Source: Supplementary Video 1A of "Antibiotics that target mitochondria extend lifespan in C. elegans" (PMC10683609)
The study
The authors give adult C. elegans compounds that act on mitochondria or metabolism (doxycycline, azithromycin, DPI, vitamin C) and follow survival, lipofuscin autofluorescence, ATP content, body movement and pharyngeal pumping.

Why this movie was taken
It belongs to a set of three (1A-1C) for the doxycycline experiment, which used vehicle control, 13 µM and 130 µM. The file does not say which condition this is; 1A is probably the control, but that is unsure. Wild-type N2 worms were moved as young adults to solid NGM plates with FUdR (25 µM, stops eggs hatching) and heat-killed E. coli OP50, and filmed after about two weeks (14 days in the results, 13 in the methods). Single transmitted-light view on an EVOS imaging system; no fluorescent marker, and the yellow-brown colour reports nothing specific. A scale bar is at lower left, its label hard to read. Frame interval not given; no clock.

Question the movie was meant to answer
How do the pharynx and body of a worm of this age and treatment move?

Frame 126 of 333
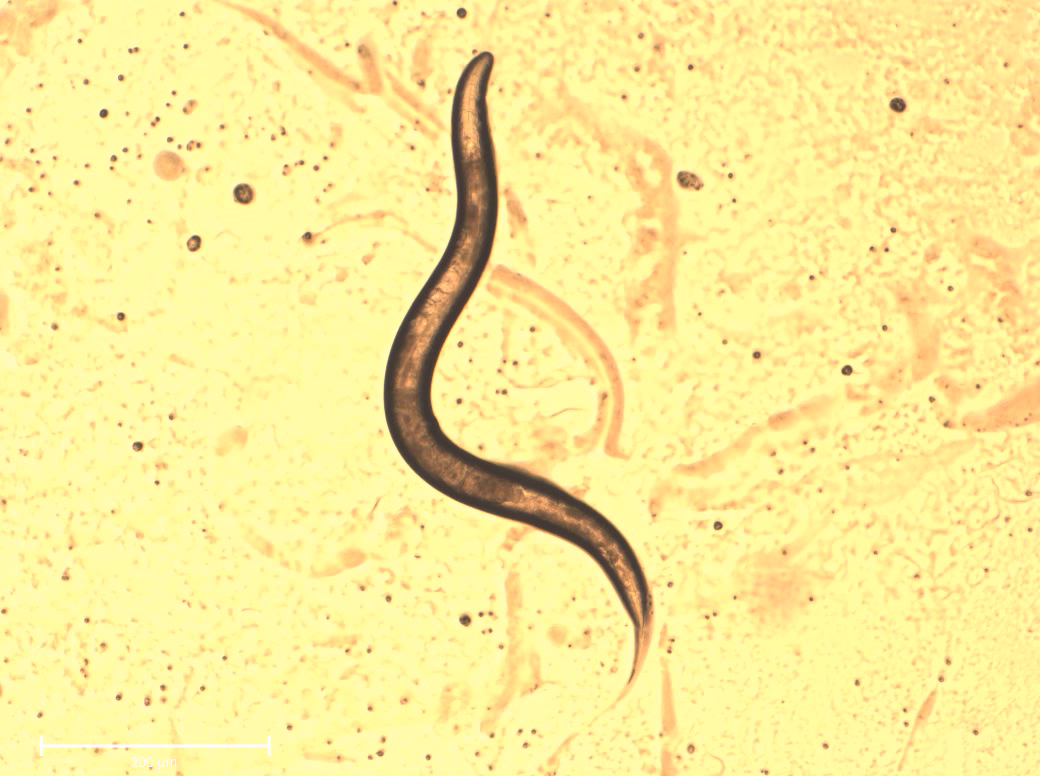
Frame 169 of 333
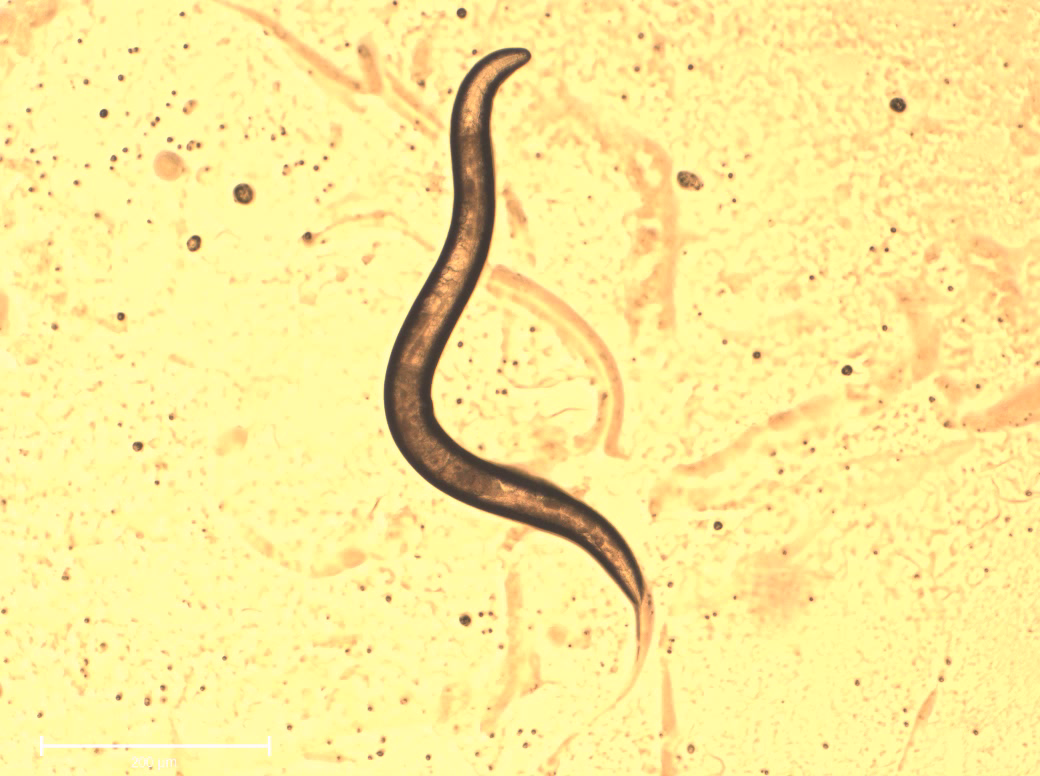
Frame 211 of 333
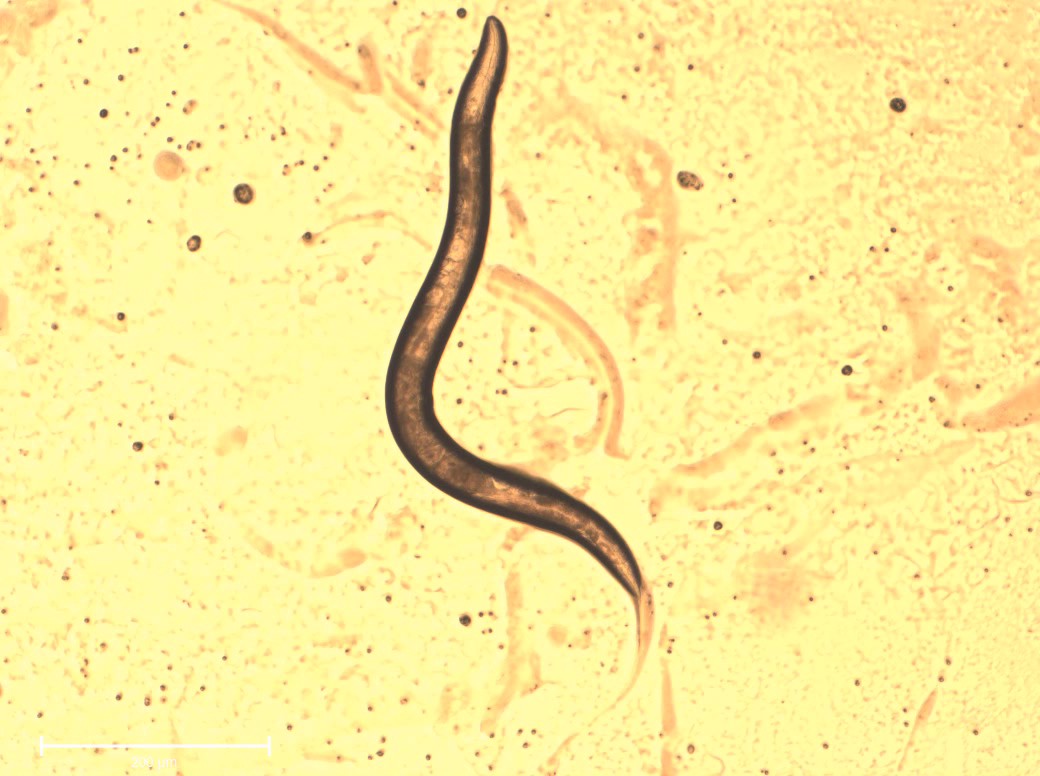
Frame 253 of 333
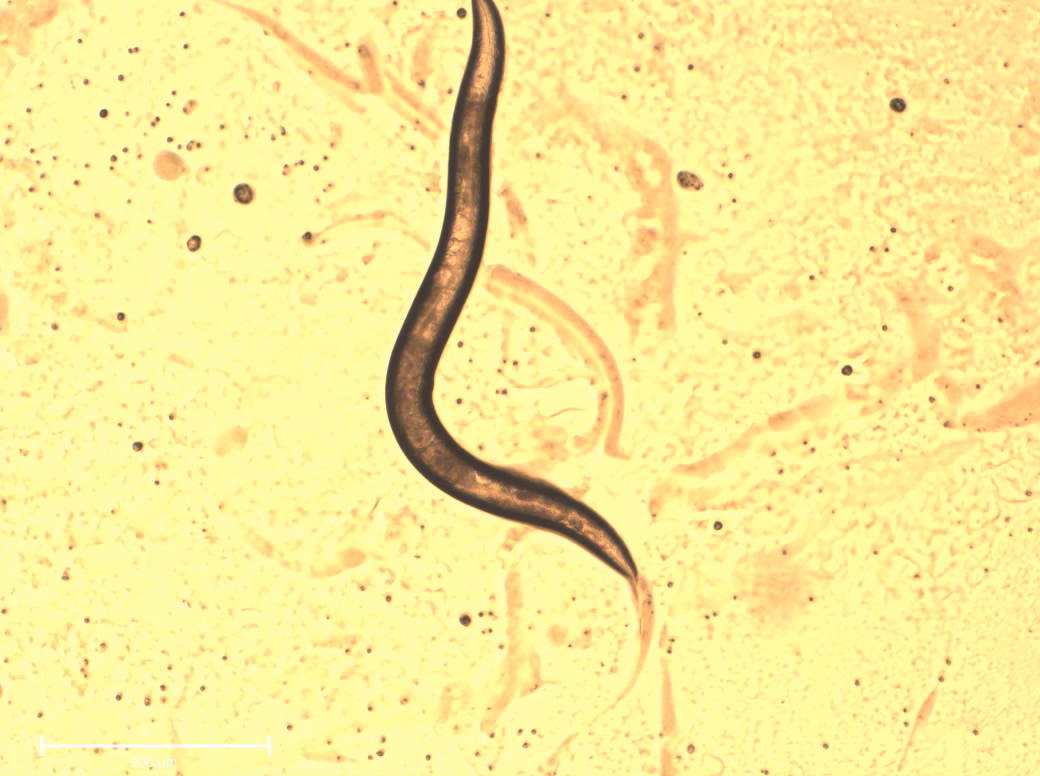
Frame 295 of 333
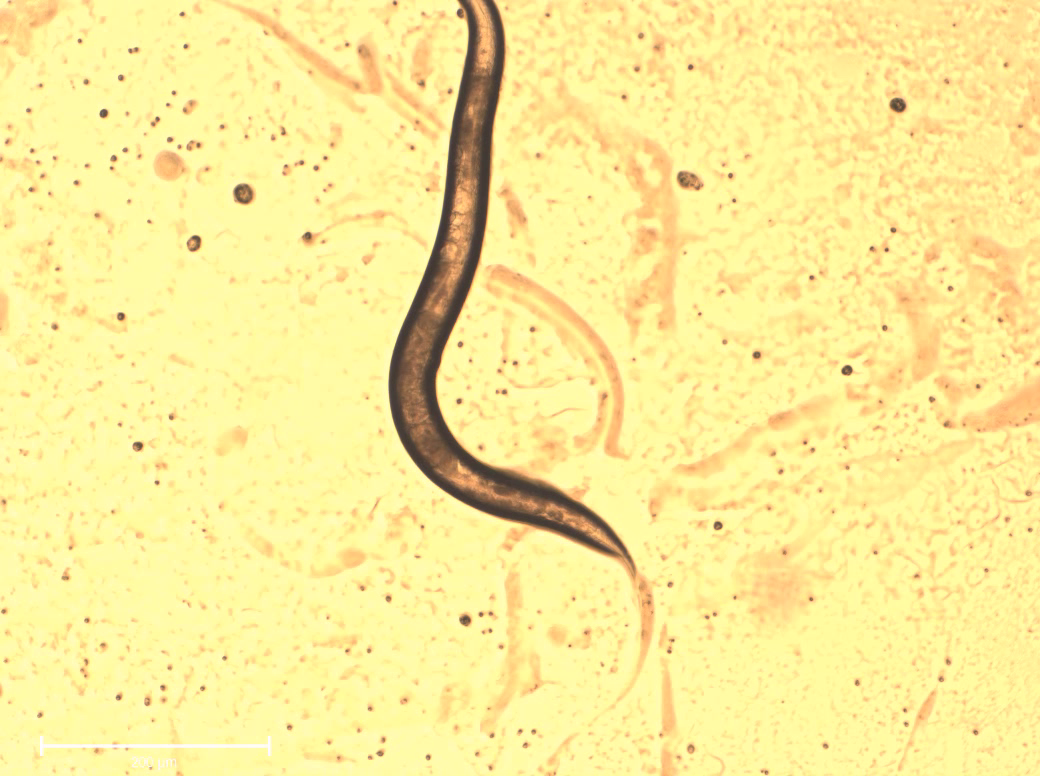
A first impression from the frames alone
A deep ventral head bend disappears without becoming a trunk bend, like a slipped wave phase. Seen: at about frame 169 the worm carries a ventral head bend, a dorsal neck bend, a ventral mid-body bend and a shallow dorsal tail bend. The head then unbends, the neck bend flattens, and by frames 253-333 a new dorsal head bend is followed by a long, nearly straight neck leading into the old ventral mid-body bend. A neighbouring ventral-dorsal pair has therefore largely vanished while the worm kept crawling forward. Known: in the usual crawling wave, front bends are relayed tailward, although small exploratory head swings need not be. Inference: the swing failed to capture the trunk rhythm, through weak head-to-trunk relay, weak neck muscle, or a deliberate cast followed by straighter steering. The interest lies in how large the lost bend was.

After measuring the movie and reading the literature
Old worm's head swing fades near a pause
In one old worm, a deep sideways head bend came undone while the body barely moved, so almost none of it reached the trunk; this resembles the 'head casts' already described in C. elegans.

What cannot be tested comes first: there is no frame rate, young control or recording of nerve or muscle, and the deep lost bend is one event in one worm.

A crawling nematode normally starts each bend at the head and hands it tailward as the body slides forward. Here a deep head bend was mostly lost. I traced the midline and mapped curvature. In frames 125-200 the head bends to image right, probably ventral, to -9.3 (curvature times body length), as deep as its first head bend (+9.6) and the mid-body bend (about -8). By frames 229-253 only about -1.4 remains behind the head. The first dorsal bend did enter the trunk, but kept only 0.56 of its depth after the body advanced 5% of its length.

The 'slipped phase' is not supported. Points where curvature changes sign continue tailward in order through frames 127-253, so a bend became shallow rather than a pair being deleted. Nor was the worm crawling steadily. Its internal texture moved 23 pixels in frames 127-166, then 3 in 166-199 and 5 in 199-211. Across that time the head angle fell from 63 to about 10 degrees. Less than half of the whole unbending fell in the strict pause, but most came within about 1% of body length of travel, before there was much to relay. An earlier, shallower swing to the same side faded while the worm was slow but not stopped, so a full stop is not required.

Other movies give mixed support. In 2A, which moves well, 7 of 8 uninterrupted testable head swings kept at least 0.70 of their depth after 5% advance; one brief swing was lost. The method therefore sees relay, and loss is not the rule in a worm of similar age. In 1B and 1C head swings come and go, but the bodies barely advance, so failed relay cannot be tested. 3A is immobile.

The best account is a head cast. Kaplan et al. (PMC7014571) separate head bends that reach the tail from casts ending before mid-body, and find more casts when the body wave is slow. Weak neck relay, which experimental inhibition can produce (PMC5780042), is a live rival and may deepen the loss. The source text passages, Figures 1, 4 and 5 and the supplementary PDF report survival, ATP, lipofuscin and pumping, not head bends.

Verdict: real event, wrong headline, known behaviour. Only its depth is unexplained, and one event cannot carry more.

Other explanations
1. Weak head-to-trunk relay or neck muscle, from age or treatment: about 18% as the main cause. For: the relayed dorsal bend itself kept only 0.56 after 0.05 L and 0.41 after 0.15 L in 1A, while 2A bends kept 0.70-0.99 after 0.05 L. Against: the head unbent with almost no body advance, before relay could be judged. Not excluded.
2. True wave slip with loss of a bend pair: about 3%. Against: ordered sign changes persist in frames 127-253.
3. Steering followed by straighter travel: a head cast may serve this; heading was not measured, so it cannot be separated. About 3% as a distinct cause.
4. Tracking or video artefact: below 1%; visible by eye, and texture tracking agrees.

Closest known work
PMC7014571 (opened, passages): of 45,129 head bends, two classes, bends that reach the tail and 'head-casts' ending anterior to mid-body, the latter commoner when the wave slows or the worm dwells. Same: a non-propagated head swing in a slow worm. Differs: one aged, possibly treated worm on FUdR and heat-killed food; no clock; a swing as deep as a relayed bend. The passages did not give cast depth, and its Figure S1, which separates casts from aborted bends, was not opened. Left as new: at most the depth, in one event.
PMC5780042 (opened, passages): head and tail rhythms uncouple when neck muscle or neck B-type motor neurons are inhibited, and in 6 of 41 worms moving between fluids. Same: uncoupling at the neck. Differs: there the tail is faster than the head.
PMC6010301: abstract opening only, not opened; SMDD proprioception in head steering.

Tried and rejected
Phase slip: rejected for frames 127-253 by ordered sign changes. Steady crawling through the event: rejected by texture tracking. My own first claims corrected: that the bend unwound wholly in a pause (31 of 74 degrees did; most within 1% L of advance), that 1B and 1C repeat the failed relay (bodies advance too little to test), and that the 2A swing at frame 145 failed (retention 0.70-1.1, though it may merge with the next same-side swing). Splice: only keyframe spikes. Last frames as a new wave: head out of view. Searches for ageing-specific lost head bends: none in returned openings; shallow search.

